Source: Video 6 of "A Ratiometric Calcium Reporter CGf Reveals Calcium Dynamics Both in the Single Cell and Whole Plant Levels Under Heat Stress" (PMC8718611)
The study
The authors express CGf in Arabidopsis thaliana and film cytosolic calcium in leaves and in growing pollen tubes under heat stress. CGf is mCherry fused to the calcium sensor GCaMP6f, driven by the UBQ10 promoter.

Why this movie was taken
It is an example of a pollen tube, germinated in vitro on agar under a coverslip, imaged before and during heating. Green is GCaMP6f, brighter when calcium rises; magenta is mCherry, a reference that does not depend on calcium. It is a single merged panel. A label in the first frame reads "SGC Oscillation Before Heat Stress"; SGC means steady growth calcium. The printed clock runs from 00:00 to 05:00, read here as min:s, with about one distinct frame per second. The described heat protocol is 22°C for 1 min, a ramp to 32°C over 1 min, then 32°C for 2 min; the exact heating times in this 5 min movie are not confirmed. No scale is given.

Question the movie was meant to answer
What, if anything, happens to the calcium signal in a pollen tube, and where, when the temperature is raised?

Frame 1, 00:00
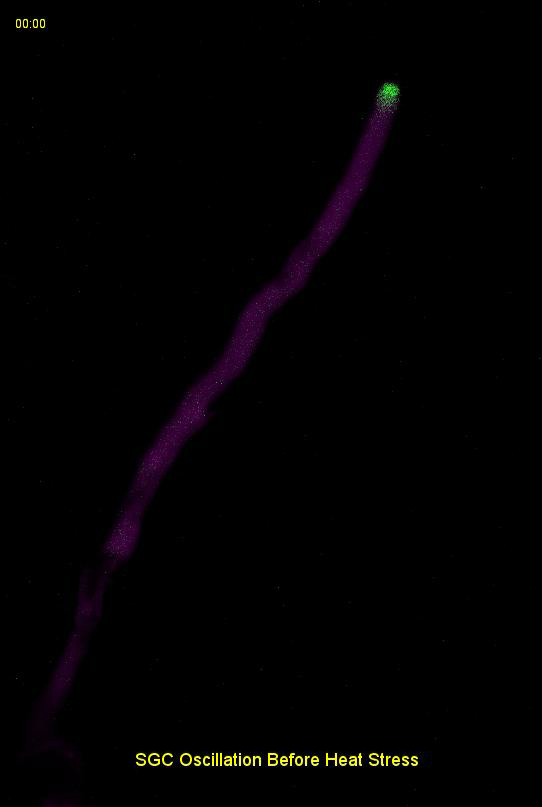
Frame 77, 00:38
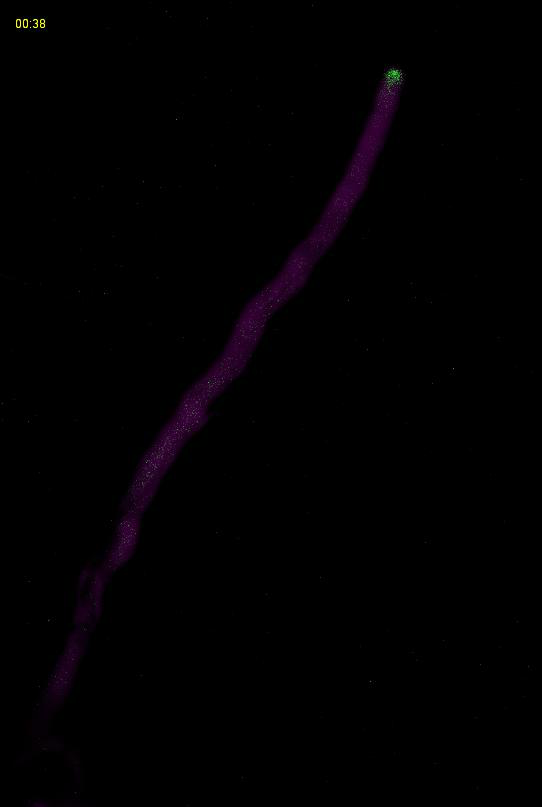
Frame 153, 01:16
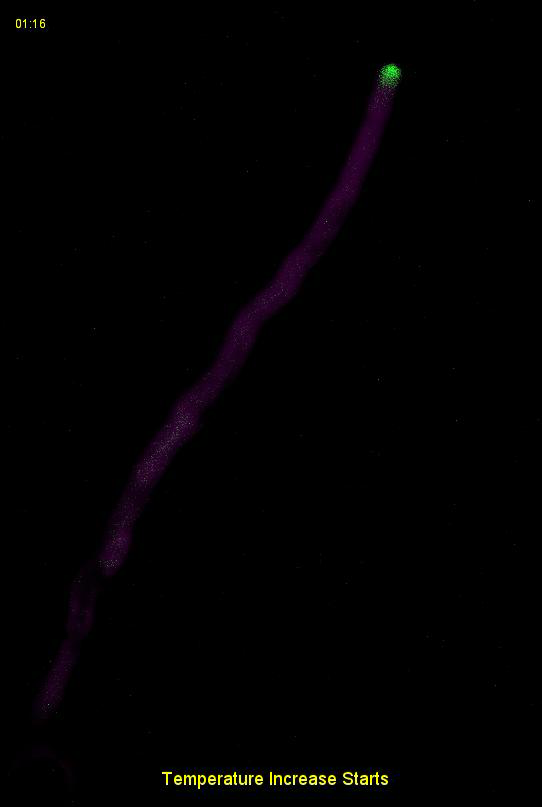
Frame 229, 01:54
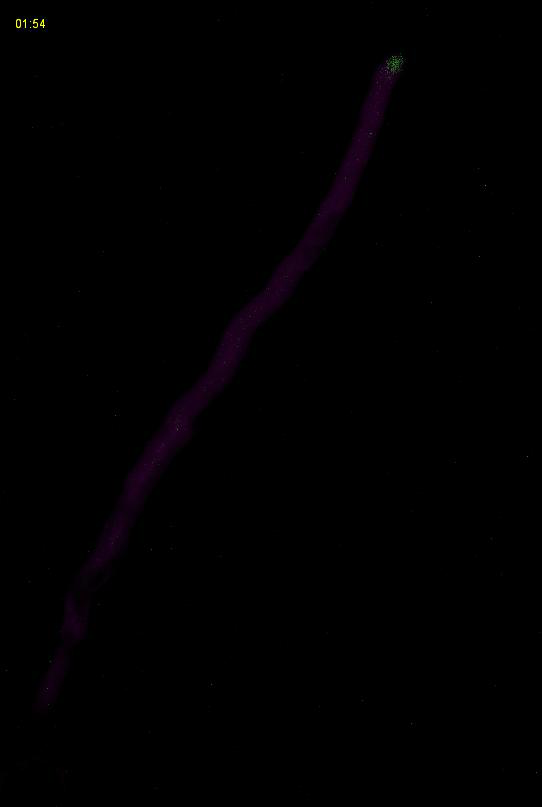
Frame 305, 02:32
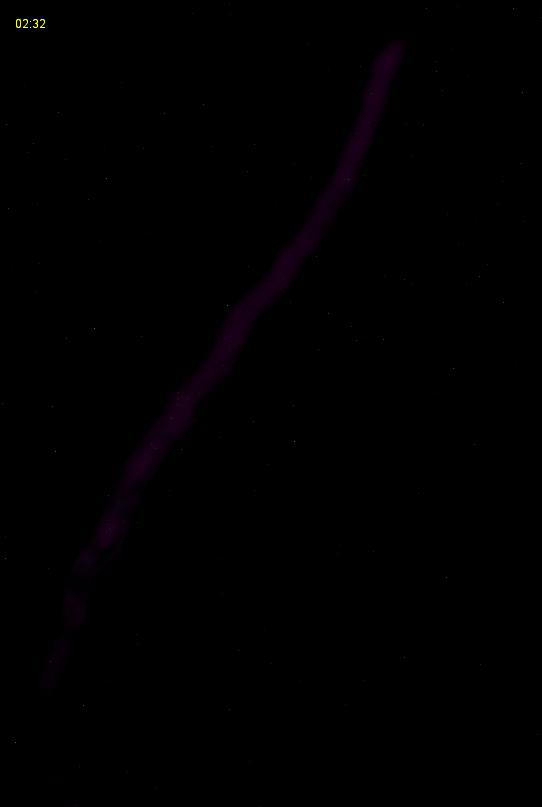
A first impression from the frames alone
An isolated, stationary shank calcium rise lasting about 20 s starts before the heating label. The patch switches on abruptly at 00:43, stays in place while the tip advances, flickers, and is gone by 01:04. mCherry shows no matching rise, and the tube between patch and apex stays dim, so neither extra reporter nor a wave from the tip explains it. It precedes the heating label at 01:00. It could be local influx, store release, or calcium in the vegetative nucleus, which fluctuates in growing Arabidopsis tubes (PMC7529407). Its fixed place while the tube grows weakens the nuclear reading somewhat, because the nucleus normally follows the tip, but 20 s is short.

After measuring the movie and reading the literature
Brief calcium flicker behind an unheated pollen tip
A patch of a growing pollen tube well behind its tip lit up with calcium for about 21 seconds before heating was labelled as starting; it is real, but the paper already reports and plots such shank 'flickers' in unheated tubes.

A growing pollen tube keeps high calcium at its tip, and the shank behind is normally dim. The first reader saw one shank patch light up before heating began. What cannot be tested here is its source: no nuclear marker, blocker or organelle sensor is present.

The patch is there. Green signal was 3.4 ± 0.55, jumped to 24.9 in a single frame at 43 s, varied between 7 and 25, and was back at baseline by 65 s. The mCherry reference did not rise to match and the tube between patch and tip stayed flat. So it is a real calcium-reporter signal, not extra protein, and not a wave from the apex. This is one event in one tube.

Two parts of the description do not hold. It is not isolated: a second, brighter patch flashed further back at 61-66 s, and the neighbouring basal shank rose modestly. And its fixed place says little. Two dark bands just behind it later travel together toward the tip and may be the male germ unit (inference). During these 21 s they moved about 3-6 rows, the patch about 4, the tip about 7. A nucleus ahead of the bands would also have looked stationary.

The other movies settle most of it. All three other tubes scored show many such events: 29 detections in Video 3, 31 in Video 4, 21 in Video 5 including four before 60 s. In sharper Video 3 frames, green rose less inside the dark organelles than in the cytoplasm in 9 of 9 measurable frames, and in 8 of 9 after scaling to mCherry; frame 136 showed no difference. That favours cytosolic flickers in that tube; applying it to this blurred movie is an inference.

The paper names these events flickers, says they occur at dispersed shank locations, often as short as 0.5 s, and plots them in Figure 5D. This event is longer, but looks like a burst of peaks, and Figure 5D and Video 5 contain long episodes. Figure 6C and Supplemental Figure S6 do not show the patch.

I tested whether flickers sit just ahead of the leading organelles. Video 5 fits (rho 0.67), but distance to the tip fits equally well; Video 3 shows no relation (rho 0.05); in Video 4, 23 of 31 lie more than 100 px ahead. I do not support it. The finding is an ordinary instance of something the source paper already reports.

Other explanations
1. Nuclear calcium (about 0.08). For: the patch lies just tipward of two dark bands that later travel together toward the tip, possibly the male germ unit, and the vegetative nucleus normally leads the sperm cells (PMC7529407); Video 3 frame 136 does not exclude it. Against: 8 of 9 measurable Video 3 frames show less mCherry-scaled rise inside dark organelles; the main tube's second event lies behind the bands. Organelle identities are unmarked. The first reader's 'fixed place' argument fails, because the bands barely moved in that window.
2. Codec, focus or debris artefact (about 0.03). Against: one-frame onset in one compact region, mCherry steady, tipward control flat, no duplicate frames.
3. Early heating (about 0.04). For: the second event starts at 61 s, near the label; exact heating times are unconfirmed. Against: onset is 17 s before the label and such events occur in normal-condition tubes.
4. Wave from the tip: not supported; the shank between stays flat.
Influx versus store release lies inside the best explanation and is untested.

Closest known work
PMC8718611 (opened; nearest): same reporter, cell and phenomenon, unstressed shank flickers. Left as new: only that this 21 s event in Movie 6 is not singled out. It says flickers are often seen, citing Keinath 2015 and Diao 2018; my searches did not find those papers, so they are unread.
PMC7529407 (opened, passages): nuclear calcium peaks in growing Arabidopsis tubes with NLS-YC3.6, one image per 3 s; differs in using a nucleus-targeted sensor.
PMC5853864 (opened, passages): calcium spikes at the tip on growth arrest, tip and shank levels compared; the passages returned did not describe isolated shank flickers.
PMC5835324 (abstract only): dual nuclear/cytosolic sensors, the tool needed here.

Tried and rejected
Automatic Viterbi tracking of the dark bands failed (its a check statistics are discarded) and was replaced by waypoint-seeded tracking. Tested whether flickers follow the dark organelles: fits 1 of 3 tubes, confounded there. Tested whether organelles share the flicker in V3: 2 of 11 frames had no usable dark pixels and 1 of 9 gave no difference after mCherry scaling. A check ran out of memory. Detector check: it recovers both visible main-movie events and the tip signal; a weak third detection (73.6 s, peak 8.3) is not claimed. Checks (supplement pages) could not be shown.

